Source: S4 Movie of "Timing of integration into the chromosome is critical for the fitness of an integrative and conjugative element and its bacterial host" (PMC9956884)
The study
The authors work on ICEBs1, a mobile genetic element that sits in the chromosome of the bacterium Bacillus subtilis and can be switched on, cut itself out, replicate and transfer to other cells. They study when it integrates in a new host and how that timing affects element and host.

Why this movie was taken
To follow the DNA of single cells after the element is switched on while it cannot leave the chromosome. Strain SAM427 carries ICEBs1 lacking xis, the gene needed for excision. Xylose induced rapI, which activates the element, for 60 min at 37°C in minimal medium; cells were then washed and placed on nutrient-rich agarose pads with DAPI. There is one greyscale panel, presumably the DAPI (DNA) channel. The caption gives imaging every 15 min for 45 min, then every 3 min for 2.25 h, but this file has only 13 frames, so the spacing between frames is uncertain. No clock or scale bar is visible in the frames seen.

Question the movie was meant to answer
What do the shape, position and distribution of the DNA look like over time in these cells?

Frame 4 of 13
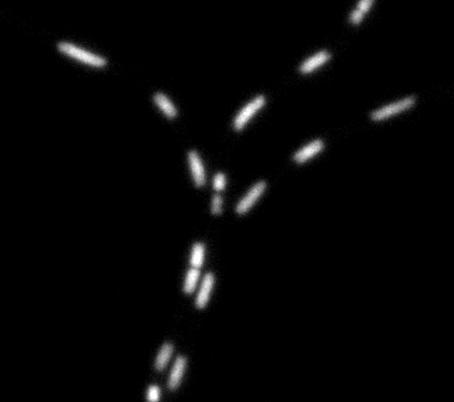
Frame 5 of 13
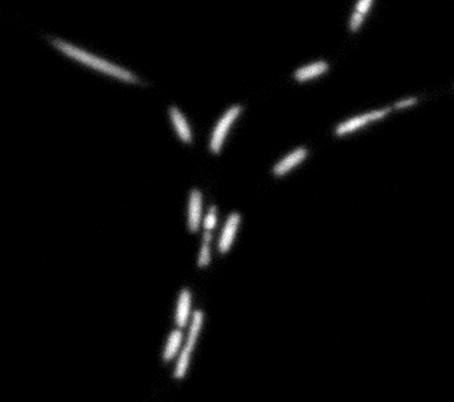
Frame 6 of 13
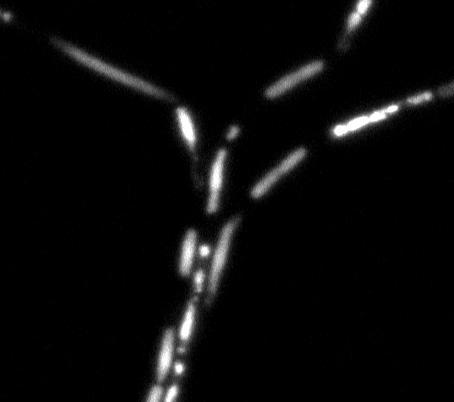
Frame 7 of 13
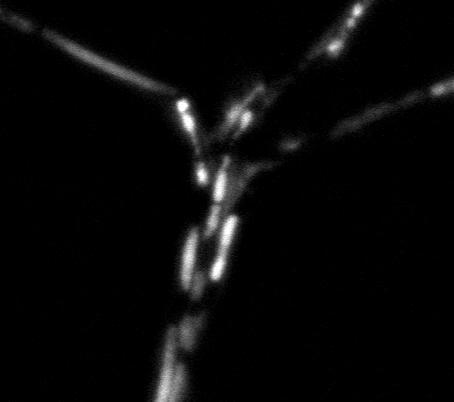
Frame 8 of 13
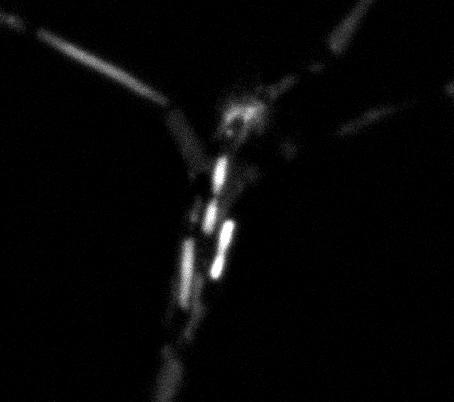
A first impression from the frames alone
A chromosome sits off-centre, trails a thread and deposits DNA at the thread's far end before collapse. Frames show that in frame 6 this nucleoid lies almost against its outer neighbour while the distance to its inner neighbour jumps and a faint thread extends into that space. In frame 7 a spot and rod remain at one side and a bright clump appears at the thread's far end; in frame 8 only haze is left. DNA has apparently been redistributed across DNA-poor cell length within one step. Inference: part of the chromosome may have been pulled or pumped away (origin segregation by Par/SMC, or SpoIIIE/SftA at a septum), or DNA amplified around the trapped element may have separated while still tethered. The off-centre position may instead reflect the neighbour's stretching or chain buckling.

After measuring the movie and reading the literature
Dying bacteria: DNA clump beside main DNA mass
In three bacteria with a trapped, self-copying DNA element, a separate DNA clump appeared in a DNA-poor part of the chain or cell before the cell broke open, and in two of them it followed a thin extension of the main DNA mass.

Untested first: with no membrane marker, locus tags, copy-number map or wild-type DAPI movie, I cannot say what the extra DNA is, whether it is specific to the trapped element, or whether it predicts death.

ICEBs1 normally leaves the chromosome before copying itself. Without xis it stays, and the paper argues that its rolling-circle replication runs into the chromosome and kills the cell. The question here is whether one nucleoid sends DNA away before it collapses.

The pixels agree with the reader. In frame 5 the nucleoid is compact with clean ends. In frame 6 a weak thread runs 30-35 pixels beyond its inner end, and in frame 7 a bright clump lies at the far end of it. In frame 8 haze is left. The nucleoid barely moved; its outer neighbour stretched toward it and the gap widened on the inner side.

'Redistributed' is more than the data show. The clump gains about half a nucleoid's signal while the nucleoid loses about a tenth, with clipping and changing dye uptake. The step is probably 15 minutes. The frame-8 ghost ends near the clump, with a blob beyond a dark gap, so a septum may have cut through.

S5 helps because it adds phase and mostly 3-minute frames. Two of three cells form a separate polar spot before lysis. In the first, the nucleoid thins, trails to the pole, and has a spot for five frames before lysis about 15 minutes after it appeared. In the second, the spot appears about 24 minutes before lysis but merges back. The third lyses with no visible spot. No septum is seen in phase, which cannot exclude a thin one. The signal is compressed, and the first cell touches the image edge for two frames.

Published panels show similar spots in both cells of Fig 4C and one of S3 Fig, under 'abnormal chromosomes' or without comment. The paper counts 62% asymmetric and 6% guillotined nucleoids, so the defect class is known.

My preferred reading is over-replicated or broken DNA entering nucleoid-free space. Plasmids in E. coli behave this way, and helP ties death to replication, but neither identifies this DNA. Septum trapping and early death remain live, most of all for the S4 cell. Pulling by Par/SMC or SpoIIIE/SftA was not tested.

What is left as new is the order of events, in three cells with one visible exception: a modest detail of a reported phenotype. Scoring polar spots against lysis in the original 3-minute data, with membrane dye, a wild-type control and tags beside the element, would decide it.

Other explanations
1. DNA cut by or moved across a mislocalized septum. For: 29% mislocalized septa and 6% guillotined nucleoids in this strain; frame-8 ghost end, dark gap and separate blob. Against: no septum visible in S5 phase and cell 2's spot merges back, but phase without a membrane dye cannot exclude a thin septum. About 35% for the S4 cell, 15% for S5.
2. Nucleoid spreading or fragmenting as the cell starts to die. For: signal rises from frame 5 to 6; the paper reports about 25% loss of cell area at PI uptake, before lysis; the withdrawn tip of S5 cell 1 in frame 20 fits shrinkage. Against: that tip still moves outward while the spot brightens in frames 15-19; cell length itself was not measured. About 30%.
3. Clump in S4 belongs to a neighbour, or is DNA from lysed neighbours. For: neighbouring chain lyses in frame 7. Against: the thread exists in frame 6 and leads to the same place. About 15%.
4. Ordinary segregation of replicated DNA. For: S5 cell 2's spot merges back. Against: small, unequal masses followed by lysis. About 10%.
5. Pulling or pumping by Par/SMC or SpoIIIE/SftA: no test either way.
6. The nucleoid itself moved outward: not supported; the neighbour extended and length was added on the inner side.
The rivals overlap, so the figures do not sum to 100%.

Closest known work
Nearest: PMC9956884, the source (opened, passages read): same cells and defect classes, and published panels show such spots; left as new is only the order of events in single cells: extension, separate spot, sometimes rejoining, then lysis. PMC11841131 (opened): active ICEBs1 and SOS; says replication of a non-excising element is lethal; no nucleoid imaging in the passages read. PMC3902917 (opened): E. coli plasmids pushed by the nucleoid to poles and gaps; similar location, different DNA and host. PMC5104909 (opened): DNA in small polar cells, SpoIIIE/SftA-dependent; septum-bound and sporulation-related. PMC3542172 and PMC4595007 (not opened, abstracts only): ICEBs1 rolling-circle replication.

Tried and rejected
Blur between two bright objects: rejected in S4, since the same nucleoid's end falls to near zero in frame 5 while the thread persists later; not rejected for the bridge signal in S5. Saturation: 12 clipped pixels do not create the clump, but clipping blocks DNA accounting. Redistribution of a fixed amount of DNA: not shown. Fast one-step move: not shown, the interval is probably 15 min. Small-object count as a population test: 0 in frames 3-5, 3 in frame 6, 2 in frame 7, 6 in frame 8, but it mixes spots, edges and lysis debris, so it was not used. S5 looked like phase only in a grey average; its blue channel is DAPI.

